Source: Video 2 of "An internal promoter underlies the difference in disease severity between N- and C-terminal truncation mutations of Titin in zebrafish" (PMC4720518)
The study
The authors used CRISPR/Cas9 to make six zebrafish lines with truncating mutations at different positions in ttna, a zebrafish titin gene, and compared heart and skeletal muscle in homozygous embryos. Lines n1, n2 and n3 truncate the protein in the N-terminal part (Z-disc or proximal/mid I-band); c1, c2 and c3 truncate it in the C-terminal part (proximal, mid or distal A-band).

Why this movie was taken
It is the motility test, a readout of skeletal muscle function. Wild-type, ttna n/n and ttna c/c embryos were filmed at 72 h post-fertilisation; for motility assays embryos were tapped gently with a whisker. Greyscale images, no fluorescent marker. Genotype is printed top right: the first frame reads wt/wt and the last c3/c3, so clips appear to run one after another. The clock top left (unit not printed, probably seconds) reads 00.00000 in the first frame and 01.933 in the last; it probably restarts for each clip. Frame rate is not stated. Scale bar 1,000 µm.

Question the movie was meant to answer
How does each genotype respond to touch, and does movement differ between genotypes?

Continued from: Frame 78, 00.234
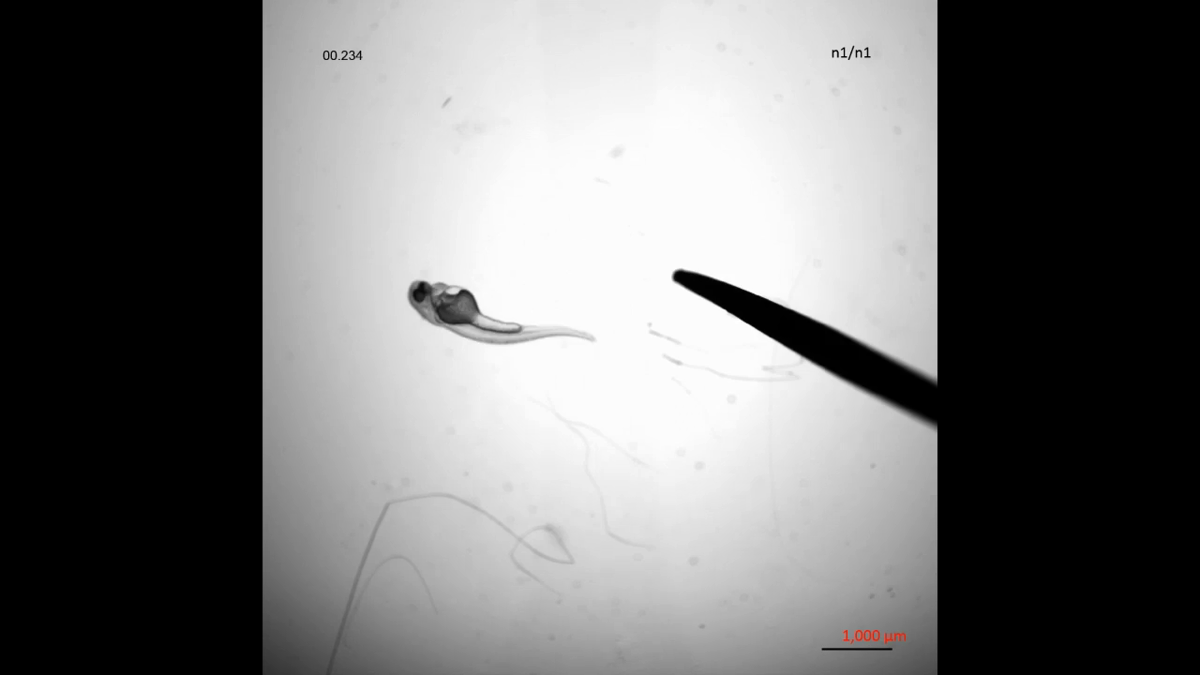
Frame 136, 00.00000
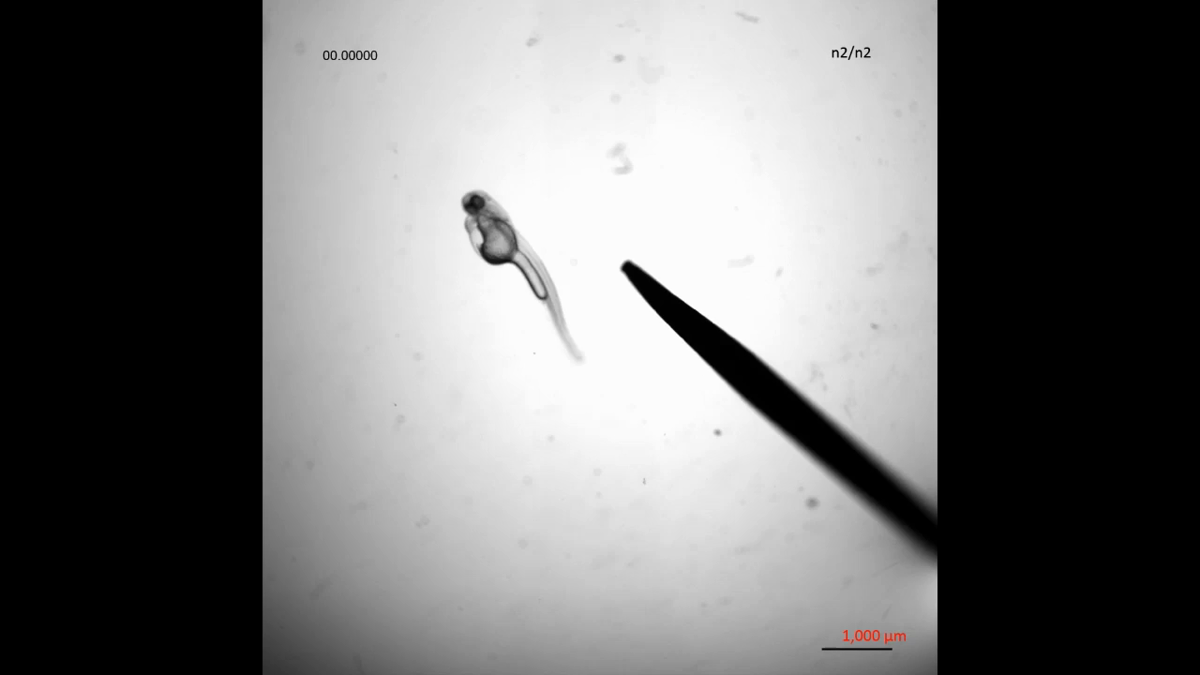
The n1/n1 embryo sustains its escape but progresses more slowly and along a turning path. After 0.234 it turns by roughly 100° and travels about 1.4 mm by 0.542, nearly pauses by 0.837, then swims off, with only its curved tail still in view at 1.733. The probe stays millimetres away, so its own muscle drives this. The tail curves one way at 1.445 and the other at 1.733, as expected if both flanks can contract.

Net head speed is roughly 5 mm/s while it moves (clock in seconds), but hidden turns make this an underestimate. Wild type left the field in under half a unit after escaping. Slightly weaker sarcomeres, less neural drive or drag from a swollen pericardium could explain the difference, as could individual variation.

The n2/n2 embryo now starts at rest, the probe about 1 mm from its trunk, at near-normal length. A pale bulge beneath the head suggests pericardial oedema, probably from poor heart function. If titin started downstream of the mutation supports n1 muscle, n2 may also swim, provided the start lies beyond n2.

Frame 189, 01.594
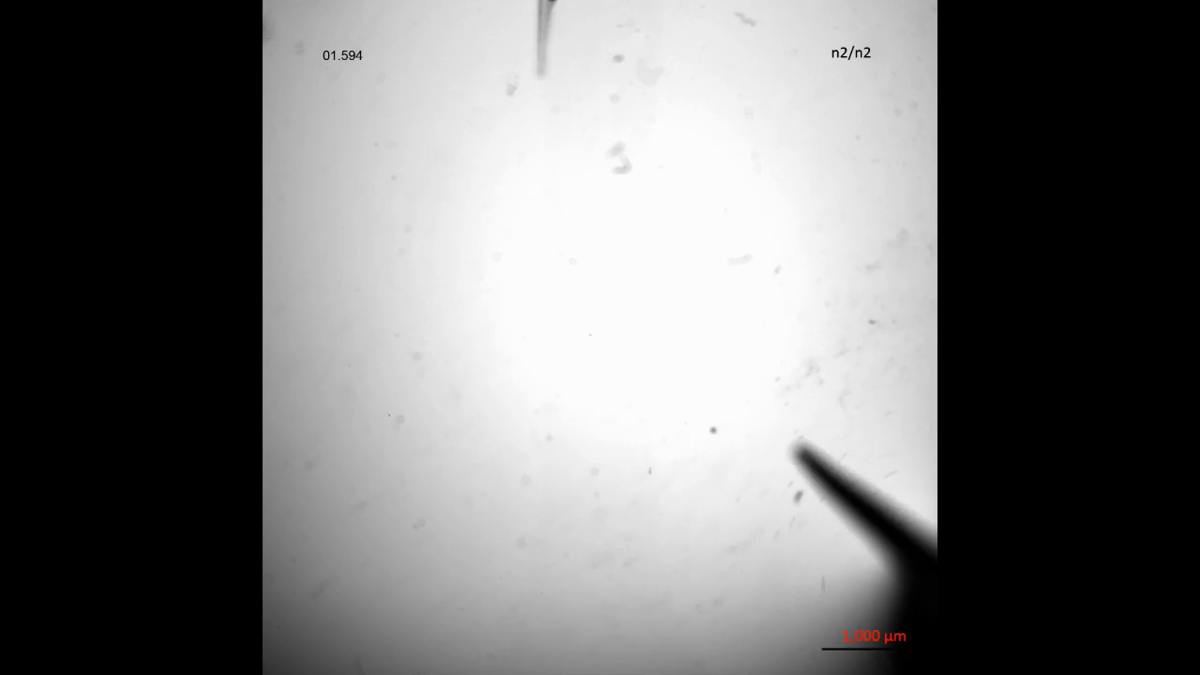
The n2/n2 embryo's trunk muscle also powers swimming, though slowly and briefly. By 0.099 its body has already left its resting line, the tail is curved to one side and the head has advanced about 0.8 mm; by 0.246 the head has gone about 1.6 mm and the tail about 2.4 mm. The probe stays about 1 mm or more away and only retreats, so it is not carrying the embryo. No contact is visible, so the trigger is uncertain: a touch just before or between samples, a water disturbance or a spontaneous bout. The tail is bent to the same side at 0.099, 0.246 and 0.694 and nearly straight at 0.391, consistent with repeated beats, although no bend to the other side is caught.

Net head speed is about 8 mm/s at first and 4–5 mm/s from 0.246 to 0.535 (clock in seconds), far below wild type's 25–28. Here an unseen start cannot explain the later difference. The embryo stops by 0.991, its tail still visible and unmoving through 1.594. Weaker sarcomeres, fatigue, oedema drag or shorter or weaker neural drive could each contribute.

Swimming is compatible with titin starting downstream of n2, but ttnb remains possible. With the body rolled, pale margins between head and yolk again suggest pericardial oedema.

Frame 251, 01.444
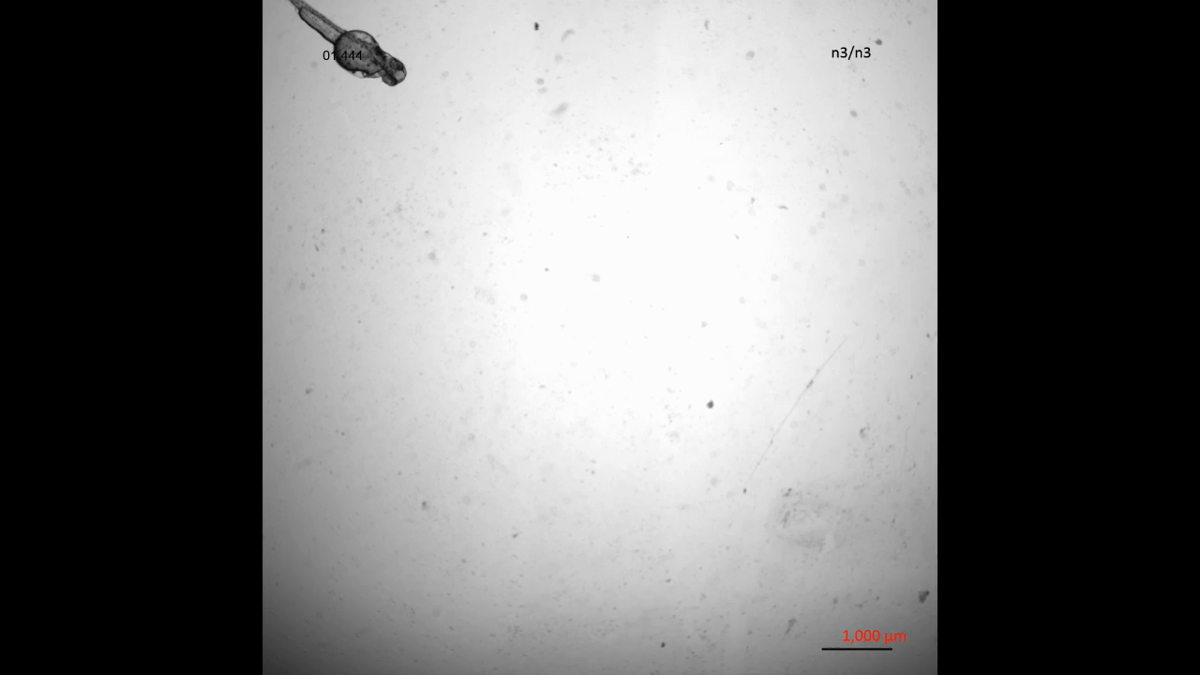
The n3/n3 embryo also turns touch into an active escape, then stops, so all three N-terminal truncations leave trunk muscle able to drive swimming. The probe reaches the trunk by the end of the yolk extension at 0.243, while the embryo still holds its resting place. By 0.396 the head has travelled about 2.5 mm and the body has turned roughly 55°, although the probe has advanced by less than a body width or so. At 0.536 the trunk and tail are thrown into a tight bend to one side, a strong contraction far from the probe.

Net speed just after contact is at least 16 mm/s (clock in seconds), close to the n1 minimum of 17 and below wild type's 25, but the exact starts are unseen. The head covers another 1.4 mm by 0.536, about 10 mm/s. The embryo is almost wholly out of view at 0.695, reappears facing the other way by 0.834 and is nearly still from 1.145 to 1.444, probably because motor drive has ended. A pale space between head and yolk again suggests pericardial oedema, which could add drag.

If titin made from a downstream start supports all three lines, that start must lie beyond n3. C-terminal truncations would shorten or remove that product too, making the c embryos the informative test against ttnb compensation.

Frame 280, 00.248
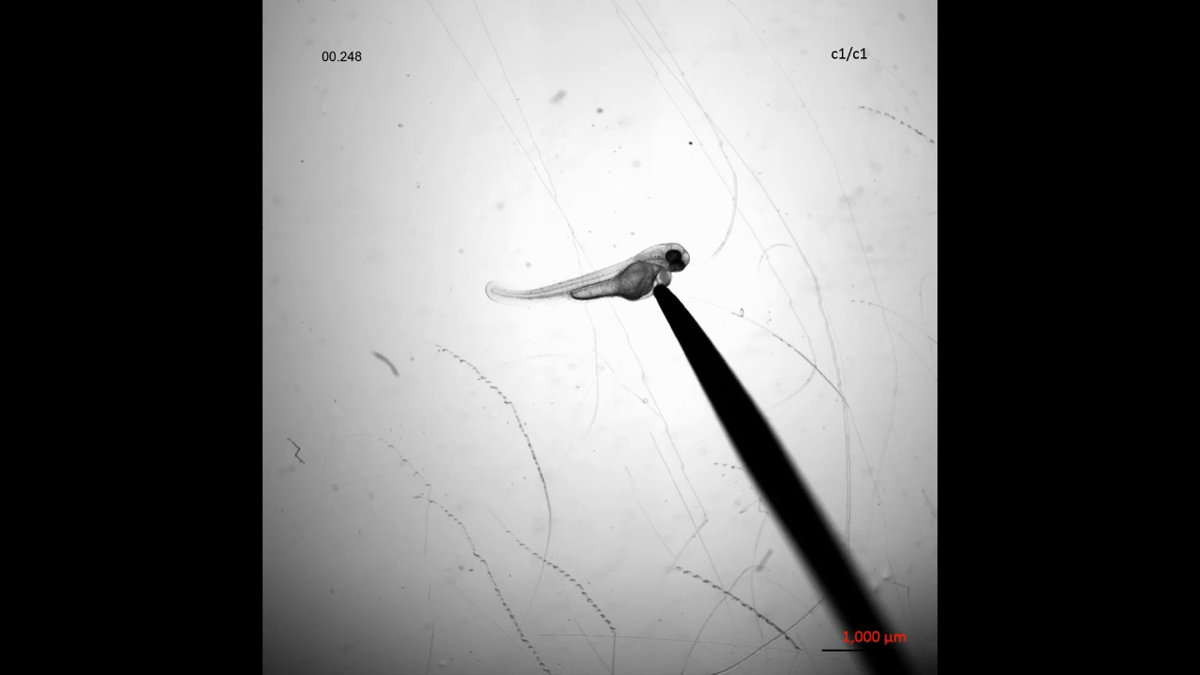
The c1/c1 embryo has just been touched but has not yet escaped, so its trunk muscle is still untested. The n3/n3 embryo stayed at rest through 1.919 after its swim, which fits an ended bout. In c1, the probe advances about 0.3 mm, mostly after 0.105, and by 0.248 lies against the heart region below the head. The whole body shifts only about 50 µm along the push, its straight trunk and slightly upturned tail unchanged, as in a passive nudge. Wild type also stayed quiet after its first push.

The site differs from the earlier trunk touches: here trigeminal neurons supplying the head skin may carry the signal. The embryo is about 2.9 mm long, so its axis formed normally in gross terms. A rounded bulge and clear space in front of the yolk suggest pericardial oedema, probably from poor heart function.

Truncation in the proximal A-band should remove titin's distal A-band and M-line part from both full-length Ttna and any downstream-start product. Swimming now would favour ttnb or partial function of the truncated protein.

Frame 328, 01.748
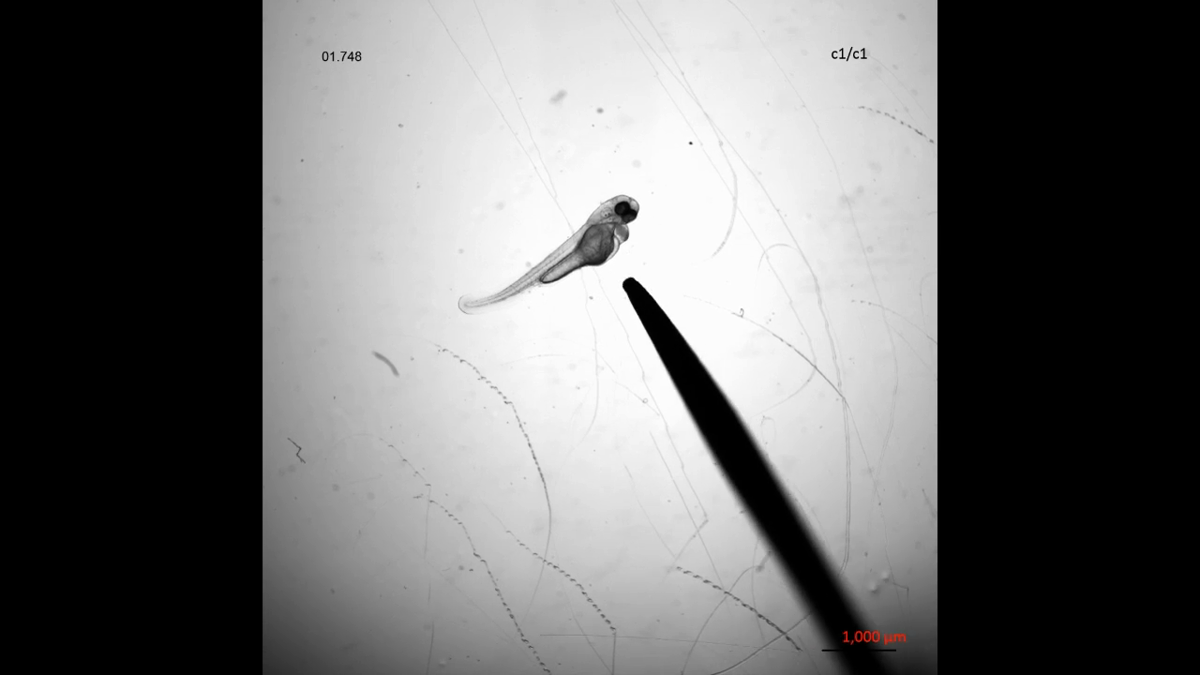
The c1/c1 embryo is touched twice without a visible escape, so its trunk muscle produces no detectable swimming here. The first push shifts it until about 0.4–0.7. It then holds still through 0.983 with the probe off, and moves again only after renewed contact at 1.150. It stays put from 1.446 to 1.748 as the probe withdraws. In total the head moves about 0.9 mm along the push and the tail about 0.4 mm, turning the body by nearly 20° with its straight trunk and upturned tail unchanged, as in a passive swing. A brief twitch could fall between samples.

Wild type swam after its second touch, and all three n embryos swam. The contrast fits trunk sarcomeres that cannot contract effectively without titin's distal A-band and M-line part. It also argues against full compensation by ttnb, and is compatible with a downstream-start product supporting n muscle. Because the touches fall near the heart and yolk rather than the trunk, and only one embryo is shown, failed sensation or motor drive remains possible.

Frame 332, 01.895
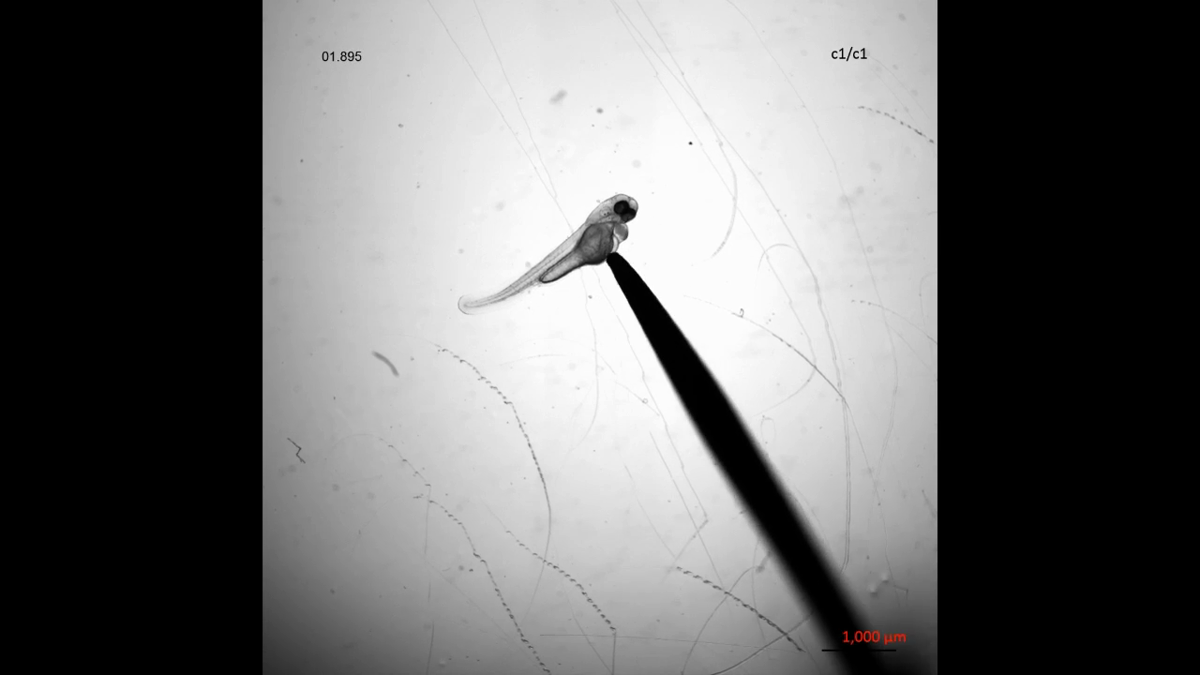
The c1/c1 embryo receives what looks like a third touch and still gives no visible escape. The probe advances about 0.4 mm and now lies at, or overlaps, the front lower edge of the yolk. The head shifts only about 20 µm along the push and the tail tip stays in place. The trunk keeps its straight line and the tail its upturned tip, so neither flank shows contraction.

Contact may be very recent, so this touch alone is weak evidence. The skin here, over the yolk next to the swollen heart region, also differs from the trunk skin touched in wild type, and may drive the escape circuit less strongly. Repeated failure nevertheless makes a single sub-threshold touch a poorer explanation, and remains consistent with sarcomeres that cannot contract effectively after the proximal A-band truncation. A contraction too weak to bend the body would look the same as absent motor drive, so recording from muscle or motor neurons would be needed to separate them.

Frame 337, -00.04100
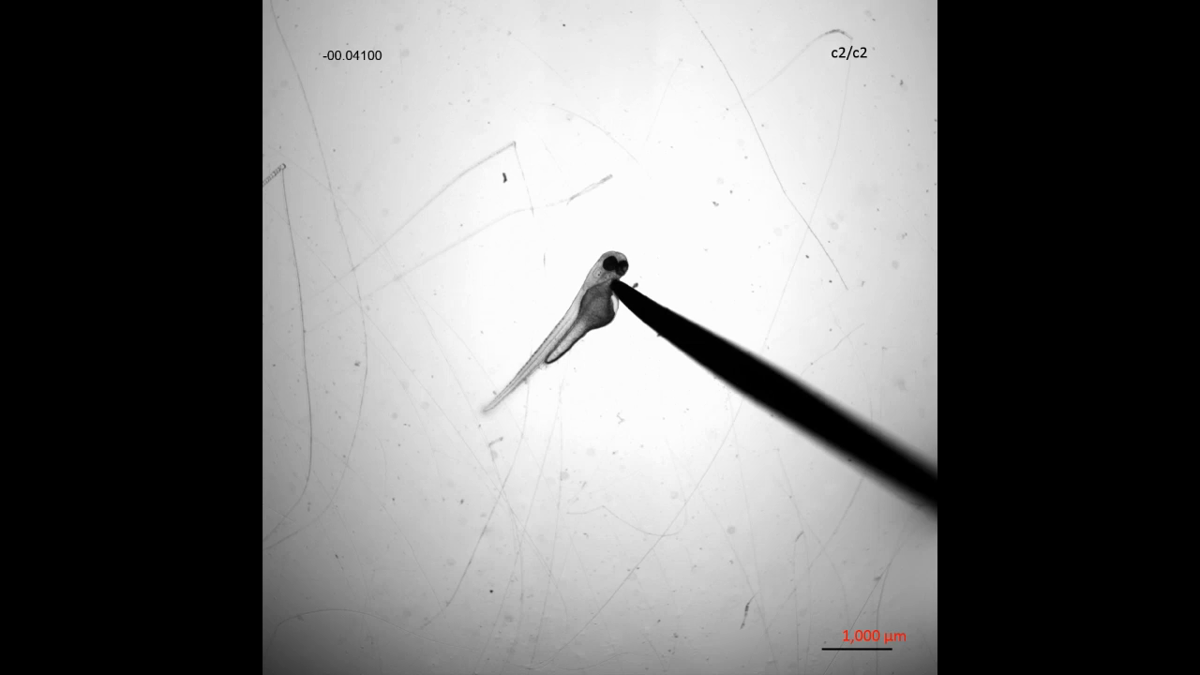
The c2/c2 embryo now begins its trial at rest, so its trunk muscle is still untested. The c1/c1 clip ends without a visible escape, though the outcome of its third touch was barely followed. In c2, the trunk and tail are nearly straight, with no bend from one flank contracting. The probe overlaps the heart region just behind the eyes, but one frame cannot show whether it is pressing on the skin. The negative clock does not time the touch: in the wild-type, n3 and c1 clips contact came about 0.25 after zero.

The embryo is about 2.9 mm long, like c1, so gross axis formation has not failed. A pale rim along the front of the yolk may be a swollen pericardium, partly hidden by the probe.

If a truncated protein is made, the mid A-band truncation should keep more of titin's thick-filament region than c1 but still lose the M-line end. Swimming would then point to the extra A-band segment, or to weak stimulation in c1. Failure would not single out the M-line end, because a premature stop can also deplete the whole product: in zebrafish lines with comparable A-band truncations, A- and M-band titin transcripts fall (PMC12854356).

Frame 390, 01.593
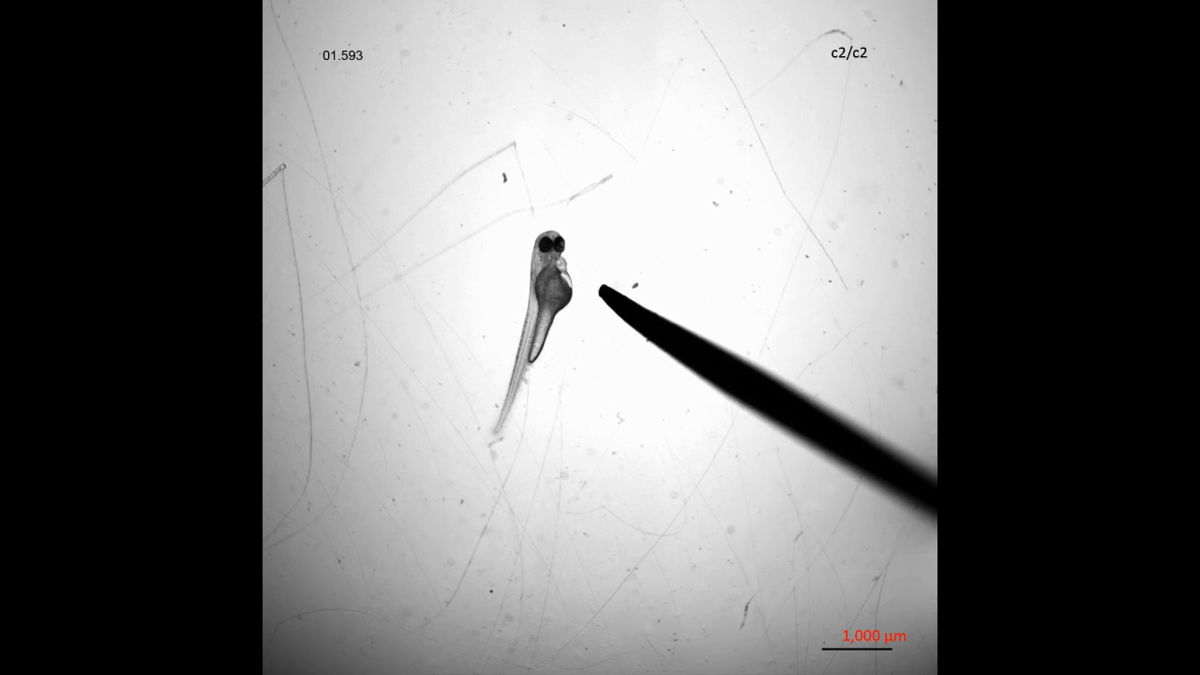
The c2/c2 embryo is pushed twice without a visible escape, so its trunk muscle, like c1's, produces no detectable swimming. It hardly moves through 0.083, has swung about 15° by 0.236 and slightly more by 0.383, holds still at 0.682 as the probe backs off, swings again by 0.992 with renewed contact, then stays put through 1.593. In total the head moves about 1 mm along the push and the tail about 0.3 mm the other way, turning the body roughly 25°, as in a passive pivot. The slight trunk curve persists after release, so body roll or posture explains it better than contraction; a brief twitch could be missed.

The extra A-band segment predicted for c2 therefore does not visibly restore function. Sarcomeres may need titin beyond c2, or the truncated product may be too scarce to help. A harmful truncated protein is less likely, since knocking down ttna did not rescue skeletal muscle in C-terminal mutants (PMC7912658). The probe pressed near the heart and on the skin just behind the eyes, so different sensory drive remains possible, although head stimulation does trigger escapes in zebrafish of 3–4 days (PMC6449028). A bulge and clear space before the yolk, now uncovered, strengthen the case for pericardial oedema.

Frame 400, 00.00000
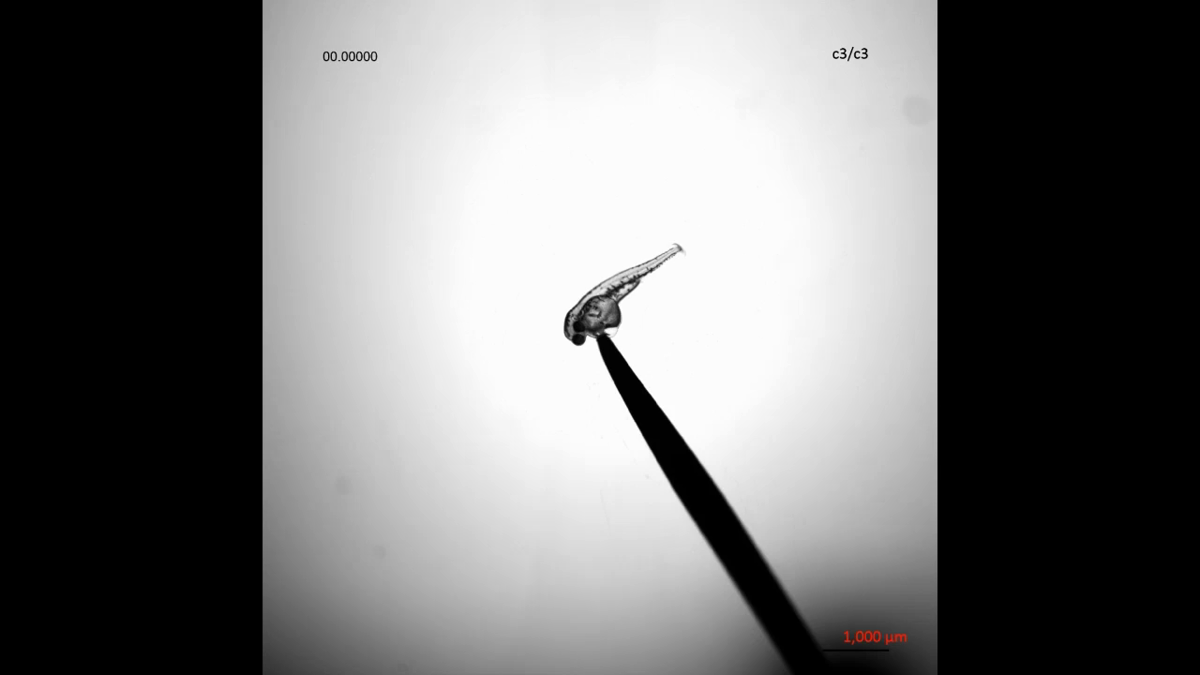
The c3/c3 embryo begins its trial at rest, so the trunk muscle carrying the most distal truncation is still untested. The c2/c2 embryo stayed put through 01.738 as the probe withdrew, so its lack of a visible escape stands.

In c3, the probe tip meets or overlaps a clear bulge at the front of a large, rounded yolk, again suggesting pericardial oedema and contact near the heart rather than the trunk. The head curls down around the yolk and the body measures only about 2.3 mm along its curve, against 2.9 mm in c1 and c2. Delayed development or abnormal body curvature could explain this, as could foreshortening. Dark pigment cells line its trunk, unlike c2's, possibly reflecting different rearing. These differences make c3 a less clean comparison.

A protein cut in the distal A-band would keep most of titin's thick-filament region but lose the M-line end. Swimming would suggest the spared A-band segment suffices. Failure could mean either that the M-line end is needed or that little truncated titin is made. In another zebrafish line lacking only the kinase and M-band regions, embryos still swam abnormally at 48 h (PMC12854356), so loss of that end alone need not abolish movement at early stages.

